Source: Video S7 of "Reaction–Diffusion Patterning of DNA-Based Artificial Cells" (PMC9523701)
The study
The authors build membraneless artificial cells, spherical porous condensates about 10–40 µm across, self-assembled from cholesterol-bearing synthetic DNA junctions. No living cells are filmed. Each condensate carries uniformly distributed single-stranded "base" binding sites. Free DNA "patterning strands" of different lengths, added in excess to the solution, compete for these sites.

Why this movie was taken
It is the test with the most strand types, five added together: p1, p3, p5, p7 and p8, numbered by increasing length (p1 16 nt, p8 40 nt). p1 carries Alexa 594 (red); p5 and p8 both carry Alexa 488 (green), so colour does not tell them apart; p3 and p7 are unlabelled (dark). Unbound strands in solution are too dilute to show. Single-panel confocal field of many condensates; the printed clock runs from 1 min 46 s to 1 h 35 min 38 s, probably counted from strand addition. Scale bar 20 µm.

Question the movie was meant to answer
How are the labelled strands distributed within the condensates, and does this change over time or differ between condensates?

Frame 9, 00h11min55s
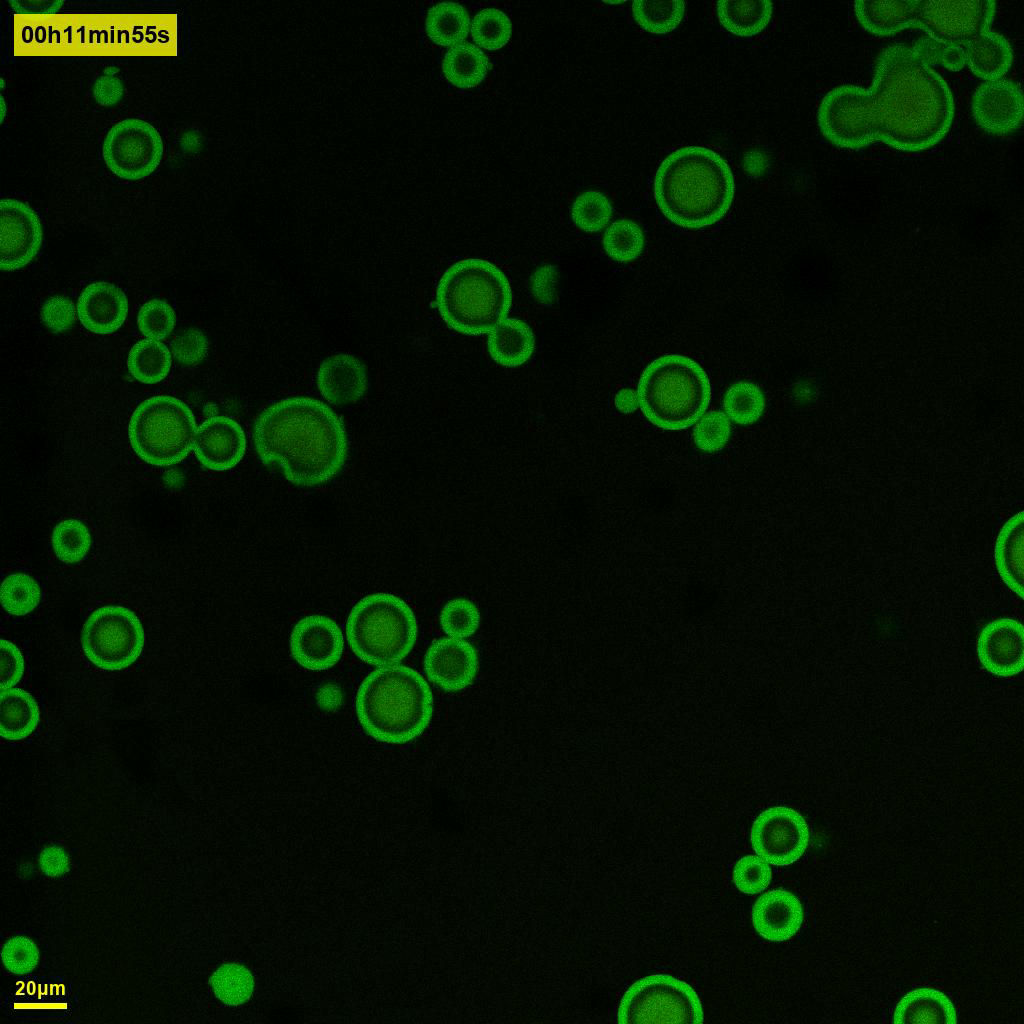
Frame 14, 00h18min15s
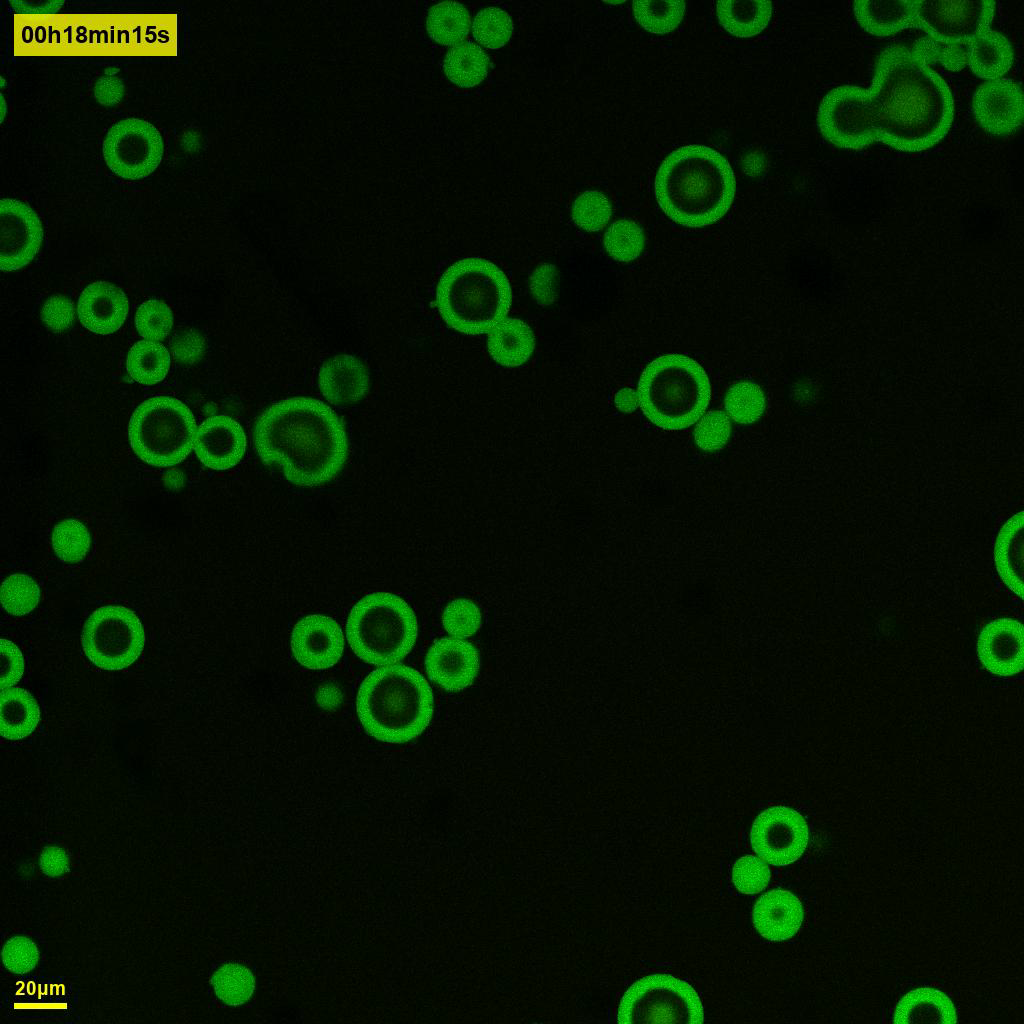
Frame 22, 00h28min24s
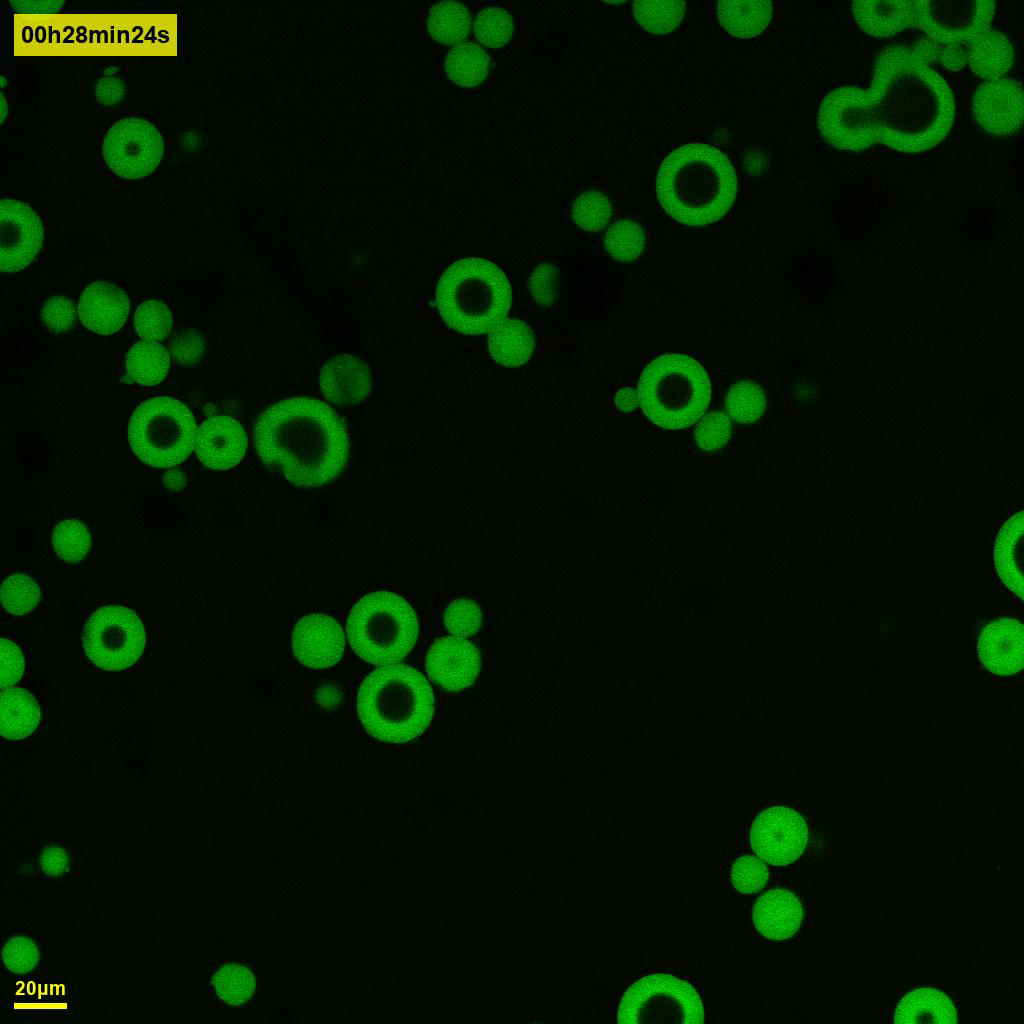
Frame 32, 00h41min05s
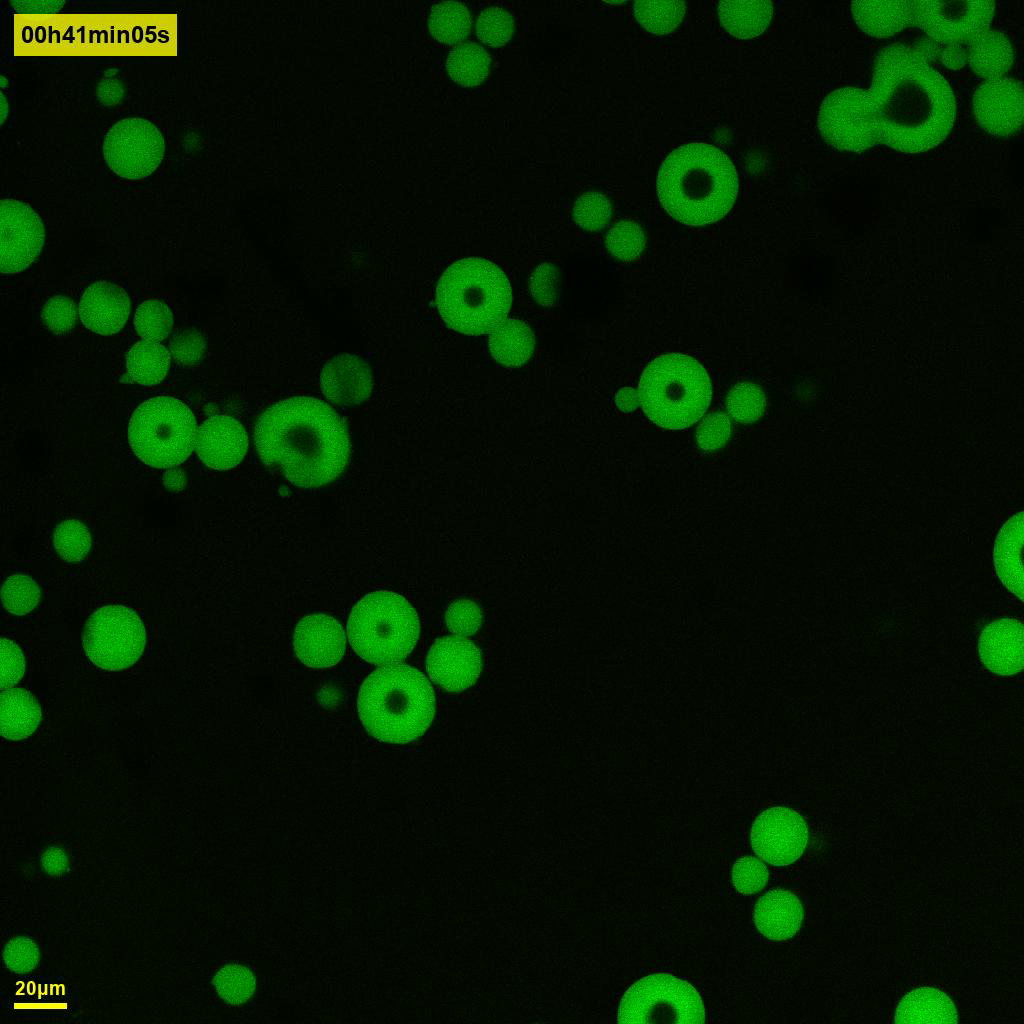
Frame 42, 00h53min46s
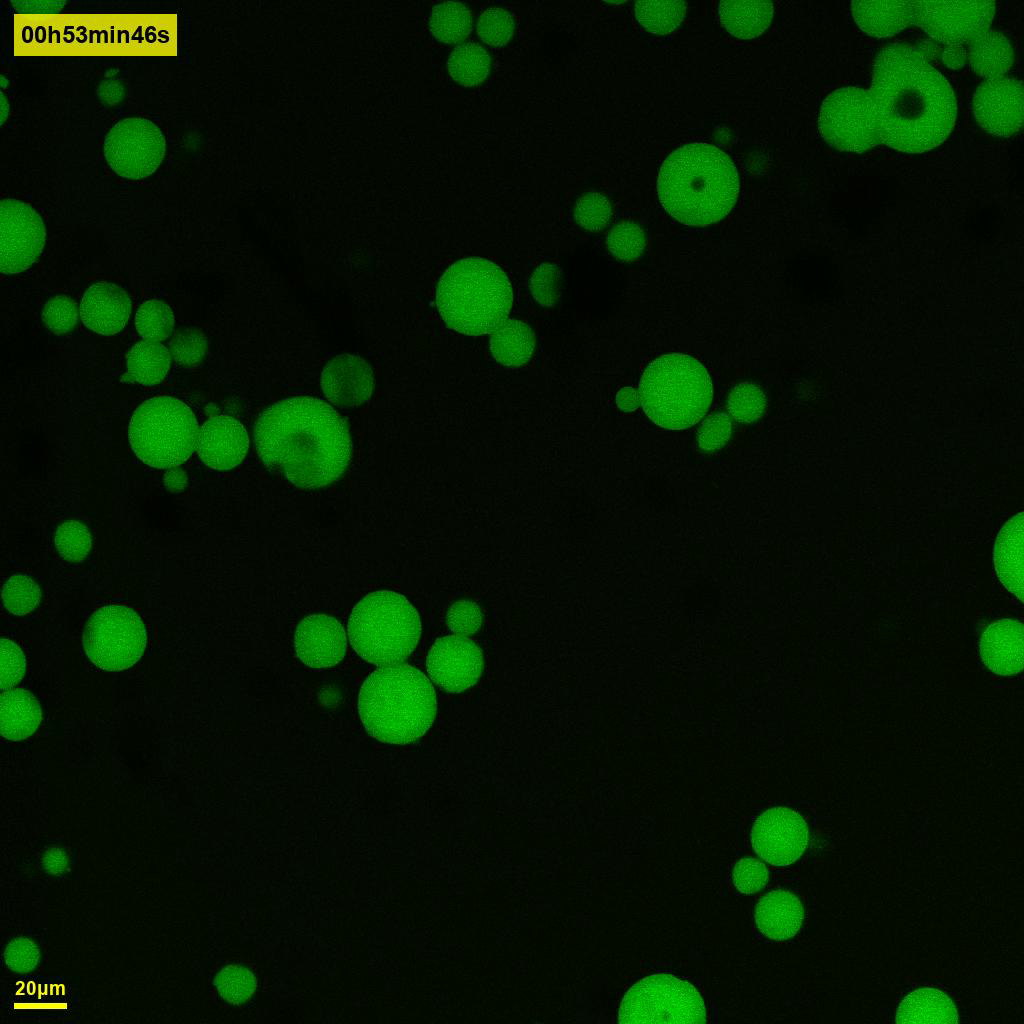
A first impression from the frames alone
The rim starts too slowly for transport through the filled shell to be the only limit. A pure shell-diffusion shrinking core should move fast while the shell is thin, slow down near half radius, then accelerate. The notes instead give about 0.15 µm/min at 12-18 min, when the rim is thin, then about 0.3 µm/min at 41-54 min and 0.5 at the end. The early rate is therefore the slowest. One reading is a second resistance: supply of p8 through unstirred solution around the sphere, which also gives a radius-squared time and would explain neighbour effects. Another is that p8 must first compete with p5 and p7 still arriving. Choosing between them is inference.

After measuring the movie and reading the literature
DNA front lacks an early burst: slow entry
In DNA droplets filling with a long DNA strand, the filled rim thickens at a nearly constant or rising pace instead of starting fast, so something besides travel through the filled rim limits the early stage; the authors' own model already contains an entry step that plays this role.

The condensates fill from outside inward as p8 captures base sites, so rim thickness reports how fast p8 arrives. If travel through the filled rim were the only limit, the front should leap inward while the rim is thin, slow near half radius, then accelerate.

The cause of what follows could not be tested: flow and preloading experiments are not in the movies. The quoted numbers also fail. In the target condensate the 12-18 min rate is 0.25 µm/min, not 0.15, and the slowest stretch is the middle, 0.22-0.23.

The missing leap is nevertheless real. The early rate should be 1.45 times the mid rate; in the five-strand movie it is below 1.3 times in 13 of 13 measurable condensates, though below the mid rate itself in only 7 of 13. Shell diffusion alone is rejected in 16 of 16. Blur cannot produce this.

With p8 alone the early rate is below the mid rate in 14 of 14 condensates, and in 16 of 16 and 20 of 20 in two further movies. Competition with p5 and p7 is therefore not needed.

An unstirred water layer is less likely but not excluded. With stated concentrations and an assumed diffusion coefficient it adds about one minute, and a radius-squared film is the worst two-term global fit in 4 of 4 movies. Against my reading, its time course fits best in 13 of 14 p8-only condensates, a shape an interface barrier shares, and the eight largest five-strand condensates scale as R^1.65±0.17, compatible with two. Crowding effects are positive but not significant.

What remains is a surface-entry limit, an early ramp in supply, or a shared delay. The source paper already fits an exchange rate k_in. Its equations with its approximate p8-only values close at 40 min, against 12.5 min without slow entry; but the simulated rim trails the measured one by about 4 min, so those values overdo the slow start. The authors' own residual maps show structure along the front. The fronts are plotted, five strands included, though that case is not fitted, and the passages read do not remark on the slow start.

Near-linear fronts (PMC12373509) and series limits in DNA droplets (PMC13645380) are known. The finding is real in weakened form and ordinary: it re-derives a parameter the authors fitted. What k_in physically is remains open; gentle flow and a truly equatorial size series with p8 alone would tell.

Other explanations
1. Unstirred solution layer (first reader's first choice). For: in single condensates the shell+film time course is the best two-term shape in 13 of 14 in S1 (but 0 of 16 in S7, 1 of 16 in S5, 2 of 20 in S3). An interface barrier has the same shape, so only size tells them apart. In the 8 largest S7 condensates the half-radius time scales as R^1.65±0.17, close to R². Against: over all clean condensates the exponents are 1.35±0.11 (S7), 0.78±0.06 (S1), 1.45±0.14 (S5), 1.14±0.24 (S3), and in the 8 largest of S1 0.79±0.09 and S5 1.12±0.17. A R² film is the worst of five two-term global fits in 4 of 4 movies (2.85, 4.37, 2.61, 1.47 min rms against 1.66, 2.34, 1.64, 1.12 for an interface term). With nominal 4 µM bulk, 235 µM sites and an assumed 90 µm²/s in water the film adds only 0.5-1 min. Crowding: positive with delay in 4 of 4 movies but significant in none (rho 0.19-0.46, p 0.07-0.49). Likelihood as main cause: 0.1.

2. p8 competing with p5 and p7. Against: slow start in 14 of 14 with p8 alone. The preload test cannot be run. Likelihood as main cause: 0.05.

3. Shared early transient or delay (mixing, sedimentation). For: best global fit in S7 is a common delay of 6.2 min (1.38 min), and shell+delay wins in 7 of 16 there. Against: a fixed delay wins in 0 of 50 condensates in the other movies, and the clock starts at insertion. A gradual ramp stays open. Likelihood as part of the cause: 0.4.

4. Linear (ballistic) front. For: shell+linear wins in 7 of 16 in S7; shell+linear is the best global fit in S1 (1.50 against 1.53 for ramp). Against: wins in 0 of 14 in S1, 1 of 16 in S5, 1 of 20 in S3; radius grows only about 5-6% in examples against fourfold volume in the known case. Likelihood: 0.1.

5. Blur, threshold or bleaching artefact: 0.05.

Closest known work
PMC9523701 (source, opened) is nearest: same data, the front plotted, and an explicit entry rate in the fit. Left as new: only the per-condensate rate comparison, the size exponents and the comparison with a water-film term.
PMC12373509 (passages opened): strands invade DNA condensates with a front linear in time that accelerates at the end. Same near-linear front; differs in fourfold swelling, a bright front, and an arrested-to-dynamic transition as cause.
PMC13645380 (passages opened): theory and FRAP on DNA nanostar droplets separating dilute-phase, interface and dense-phase limits with R², R and R-independent times. Same series-resistance logic; differs in being equilibrium exchange, not an irreversible binding front.
PMC11424094 (abstract seen only): interface resistance in condensate exchange.
Shrinking-core kinetics with external resistance: established knowledge.

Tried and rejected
Half-maximum, steepest-gradient and fixed-threshold fronts compared; fixed threshold disagrees before 12 min and near closure. Integrated-intensity thickness in S1 was rejected because it underestimates later thickness (brightness is not uniform with radius). Film, interface, delay, ramp and linear-front terms fitted per condensate and globally; the winner differs between movies, so the form of the second term is not settled. Global fits left out curves with jumps or poor shell+delay fits (14, 12, 16 and 20 used). Crowding test inconclusive. Three S7 tracks with front jumps dropped.

